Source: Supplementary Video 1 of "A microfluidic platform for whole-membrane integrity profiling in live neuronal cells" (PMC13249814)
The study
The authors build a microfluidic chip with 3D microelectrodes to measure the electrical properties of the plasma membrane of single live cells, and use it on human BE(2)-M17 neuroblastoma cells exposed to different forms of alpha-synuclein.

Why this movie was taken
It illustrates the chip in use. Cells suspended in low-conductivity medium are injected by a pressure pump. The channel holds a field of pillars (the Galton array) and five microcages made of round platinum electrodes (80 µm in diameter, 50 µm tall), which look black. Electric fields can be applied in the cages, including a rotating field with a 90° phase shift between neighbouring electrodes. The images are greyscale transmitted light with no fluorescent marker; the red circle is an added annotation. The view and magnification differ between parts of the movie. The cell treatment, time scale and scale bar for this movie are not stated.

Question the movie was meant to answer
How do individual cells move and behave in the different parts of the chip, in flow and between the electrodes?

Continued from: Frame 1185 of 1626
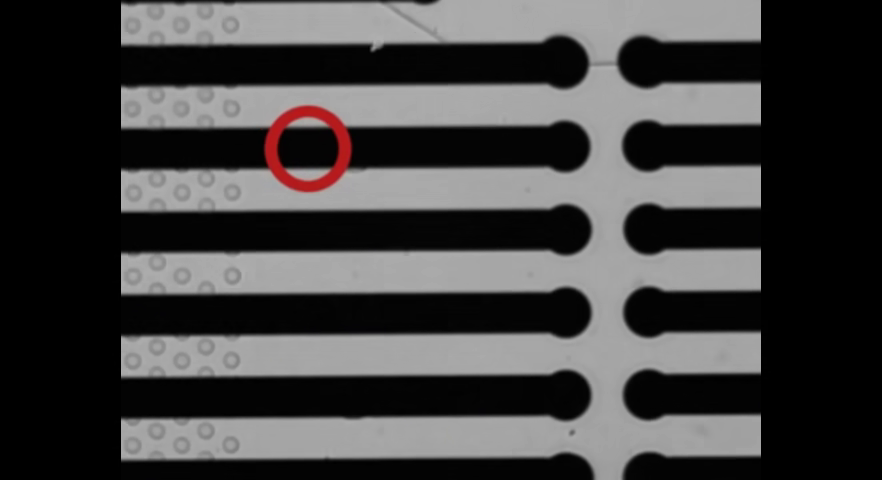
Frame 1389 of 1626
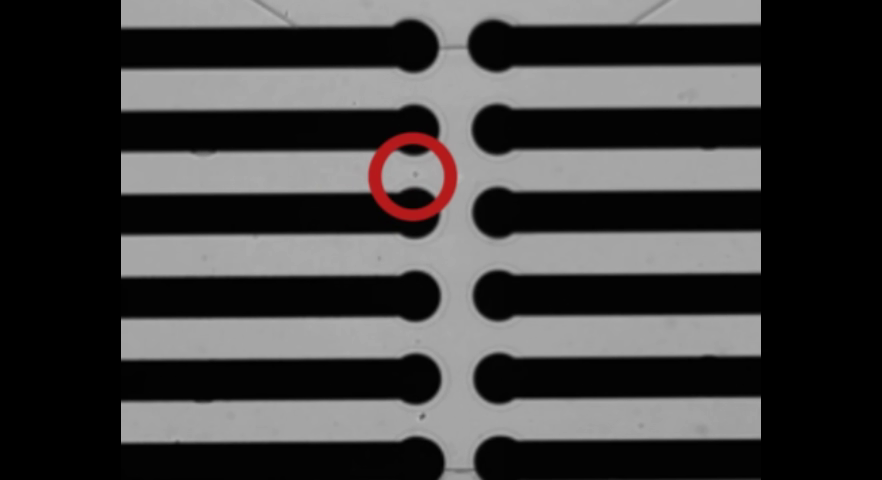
The flow carries the marked cell out from under the lead and into the entrance of the second cage, so the shared electrode has not blocked it. It makes little headway before reappearing as a compact speck, then crosses the last five electrode diameters at a steady pace of about 3 µm per frame, doubling on the final approach between the two upstream electrodes. It first drifts across the strip toward the neighbouring lead, then moves back toward the midline as it enters.

The recentring and quickening fit streamlines converging through the pinch. Negative dielectrophoresis, which can push cells away from strong field near electrodes, could also centre it, but would not by itself explain the faster entry. In a closely related pillar-electrode chip, energised entrance electrodes form a barrier that can keep cells out [PMC6771916]; no slowing of that kind shows here, so any field at the entrance is probably weak or off. The cell has plenty of clearance and passes a small stuck body without capture. Trapping and rotation are not yet shown.

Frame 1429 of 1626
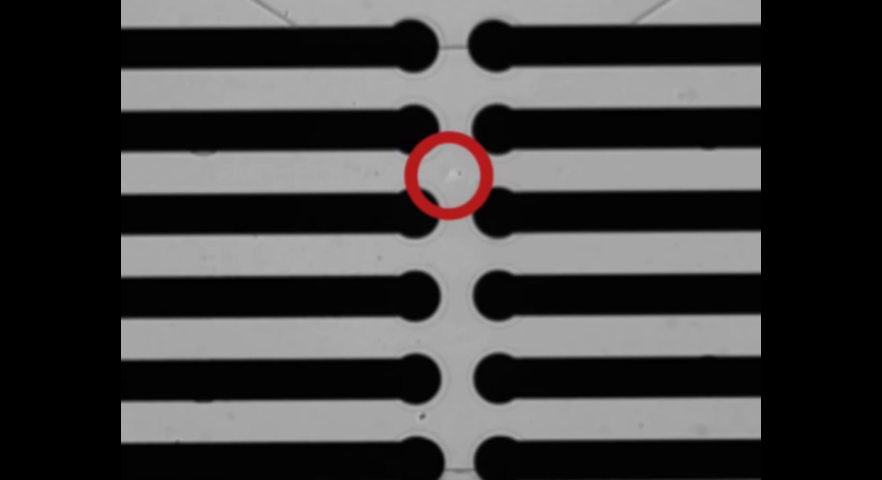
The marked cell has reached the middle of the second cage and almost stopped. It advances about two thirds of an electrode diameter in the first third of the interval, then only about another quarter, ending near the midpoint of the four electrodes, slightly past it. Its pace falls from about 5–6 µm per frame between the upstream electrodes to under 1 µm per frame inside the cage, well below its earlier steady approach. The medium should slow as it leaves the pinch, but probably not that much, so the pumped flow has been reduced, a field is holding the cell, or both.

Nothing here reports the flow independently: the only other body in the lane, upstream of the cage, was already stuck and does not move. For cells less polarisable than the medium, negative dielectrophoresis pushes them to the low field energy at the cage centre. In a closely related chip, that force held M17 cells against flow, while for weakly held lymphocytes the flow was stopped once they were in the cages [PMC6771916]. The slight continued creep could be residual flow or settling toward the minimum. No adhesion to an electrode is seen. The cell remains a compact speck partly masked by the pointer, so rotation cannot be judged and its membrane remains untested.

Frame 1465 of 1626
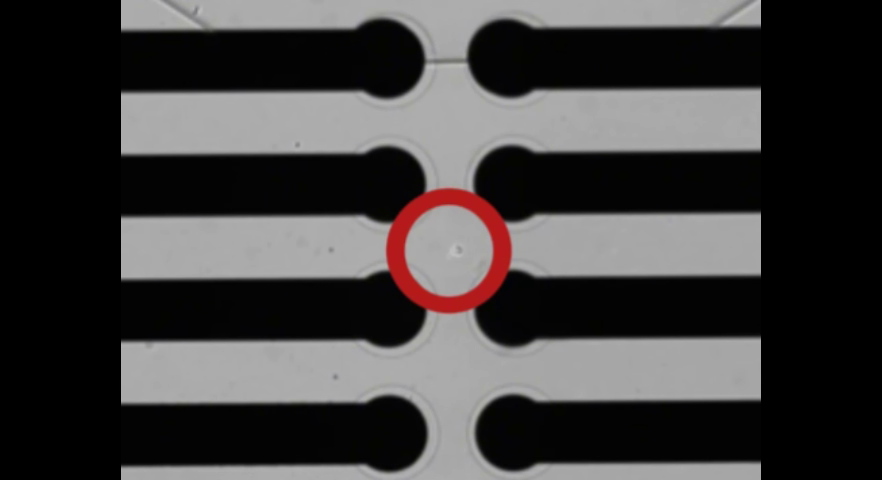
The marked cell now hovers near the centre of the second cage, so transport has given way to holding, whether passive or electrical. Against the 80 µm electrodes it lies roughly 5–8 µm downstream of the midpoint and about 3 µm to one side of the midline. It wanders by only a few micrometres, perhaps still creeping slightly downstream, which is close to measurement error. The picture cuts to a higher magnification early on, so the cell's larger appearance is not swelling, and the real time skipped at the cut is unknown.

Stopped flow alone would leave it here. A field with negative dielectrophoresis would also hold it near the centre, where the field is weakest, so the two cannot be separated; a weak residual flow against such a trap could explain the downstream offset. Strong positive dielectrophoresis is unlikely, since that would draw the cell onto an electrode.

When the pointer moves aside, the cell appears as a compact, roughly round body, about 10 µm wide, with no blebbing or lysis resolvable. No surface mark reveals spin, so its membrane remains untested.

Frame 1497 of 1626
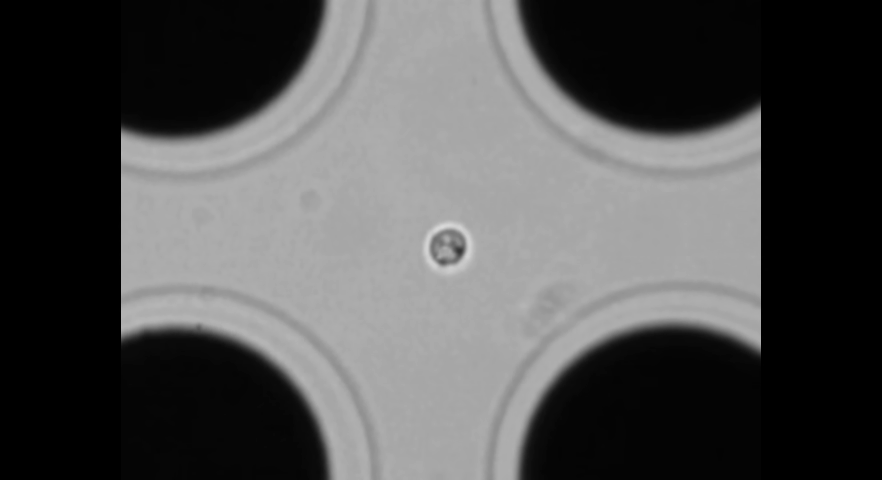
The cell stays held near the middle of the second cage and is now seen to spin in place. Higher magnification shows a round, granular body with a bright refractile rim and a dark patch near one edge. That patch swings clockwise, as viewed, by about 50° or more in some twenty frames while the outline stays put, roughly 2–4° per frame. The pointer crosses the cell at times and adds a false pale patch, but the dark patch can be followed past it. Spin about the viewing axis is what a rotating field between four upright electrodes should produce, by dragging on the cell's induced dipole, so electrorotation is the likely cause. Cells rolling along the floor in flow would turn about a different axis.

The cell is about 10 µm across against the 80 µm electrodes, so its larger appearance is not swelling. The smooth outline, with no visible blebs, fits a rounded, grossly intact cell, but cannot reveal small leaks or pores. The same smudge beside a downstream electrode identifies this as the same cage. The cell sits about 7 µm downstream of the cage's midpoint and 4 µm to one side of the midline, so the small offset noted earlier is real. Residual flow against a weak trap, or resting in nearly still medium, would explain it.

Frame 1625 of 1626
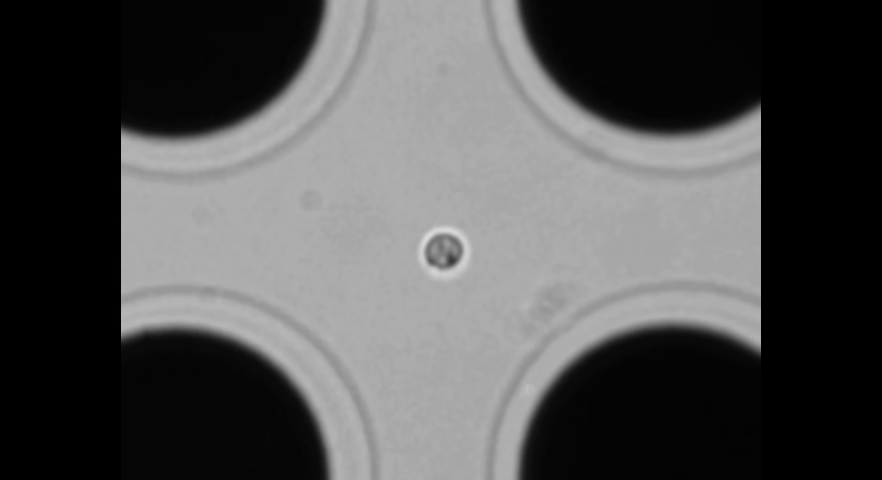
The cell spins steadily in place, completing just over one clockwise turn, as viewed, at about 3° per frame. Dark and pale patches of its cytoplasm circle together while its outline stays round, and after one turn, about 115 frames, nearly the same pattern returns, so the cell turns as a rigid body about the viewing axis. This is what electrorotation would produce in a cage driven with a 90° phase shift between electrodes. The spin keeps its sense while the cell drifts first downstream and then back, and shear at such slow drift should be far too weak to drive it, so tumbling in residual flow is unlikely. Whether the cell follows or opposes the field cannot be told, because the field's own sense and frequency are not given.

The cell also moves about 5 µm downstream, then more slowly drifts back, ending about 1 µm upstream of where it began and about 1 µm farther from the midline. Dielectrophoretic restoring force could return it. A faint speck hugging an upstream electrode slides some 20 µm upstream mainly while the cell is moving downstream, so the two do not share one backflow; local fluid circulation near electrodes is possible. Holding is loose, with no sign of adhesion.

The cell's diameter stays at 9.7 µm to within about 1%, without blebbing or lysis, so it remains grossly intact. Measuring membrane capacitance and conductance would need its real spin speed at known field frequencies, which this movie does not give.

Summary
A rounded, suspended cell, presumably BE(2)-M17, cannot swim, so pumped medium carries it; in the cages, fields can act on charge built up at its poorly conducting membrane. The marked cell drifts in open channel (frame 1), turns along the array's flank (to about frame 133), then enters the posts (by 229). It weaves between them, tending to slow before a post and quicken in the gap, then keeps a nearly straight lane (about 741–1017) before crossing sideways and leaving the array (by 1161). It slows sharply just beyond (1185), then crosses at a steady pace and quickens into the second cage (by 1389). Leads hide parts of this path. It nearly stops near the cage centre (1429–1465), through reduced flow, electrical holding or both. Enlarged views show a round, granular cell, about 10 µm wide, spinning clockwise as viewed (from about 1474), with just over one full turn in 1497–1625. It shifts about 5 µm and returns, without measurable swelling, blebbing or lysis. Times are frame numbers; the real time scale is not stated, and the picture cuts between magnifications (1432, 1471, 1495).

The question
Largely answered for one cell. It follows the flow through open channel and posts without lasting capture (frames 1–1161), enters a cage between two electrodes (1185–1389), stays near its centre (1429–1625) and spins there at about 3° per frame (1474–1625). The spin's axis, steadiness and constant sense make electrorotation much likelier than tumbling in flow, though the field is not reported. What holds the cell is less clear: no free particle reports the flow as it stops, so a flow cut and negative dielectrophoresis both fit; a related chip used both [PMC6771916]. With one marked cell, the movie cannot show how cells are distributed among cages, and without field frequency and real time it gives no membrane capacitance or conductance.

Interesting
First, the cell's interior is uneven, and its dark and pale patches circle together and recur after one turn (1497–1625), so they belong to the cell. An off-centre nucleus, vacuoles or granules could cause this, and might make a uniform-cytoplasm model of electrorotation less accurate. The unevenness is certain, its identity is not. Nuclear and organelle dyes, combined with spin spectra of the same cells, would test it.

Second, the cell spins while sitting about 7 µm downstream of the cage's midpoint and 4–5 µm off the midline, moving about 5 µm and back (1497–1625). Since field strength varies across a cage, such an offset might bias the spin and hence the fitted membrane values. A speck at an electrode's edge slides upstream mainly while the cell moves downstream, so simple shared backflow is unlikely. Confidence in a weak trap is moderate to low. Tracking spin and position with field on and off, with beads and flow tracers, would test it.

Third, the marked cell passes a stuck body without capture, while several bodies stay lodged among the posts (917–1013). Cells may differ in surface adhesiveness, or the stuck bodies may be debris. Confidence is low. Viability and adhesion-protein staining of retained and passing cells, with and without an anti-adhesive coating, would test it.

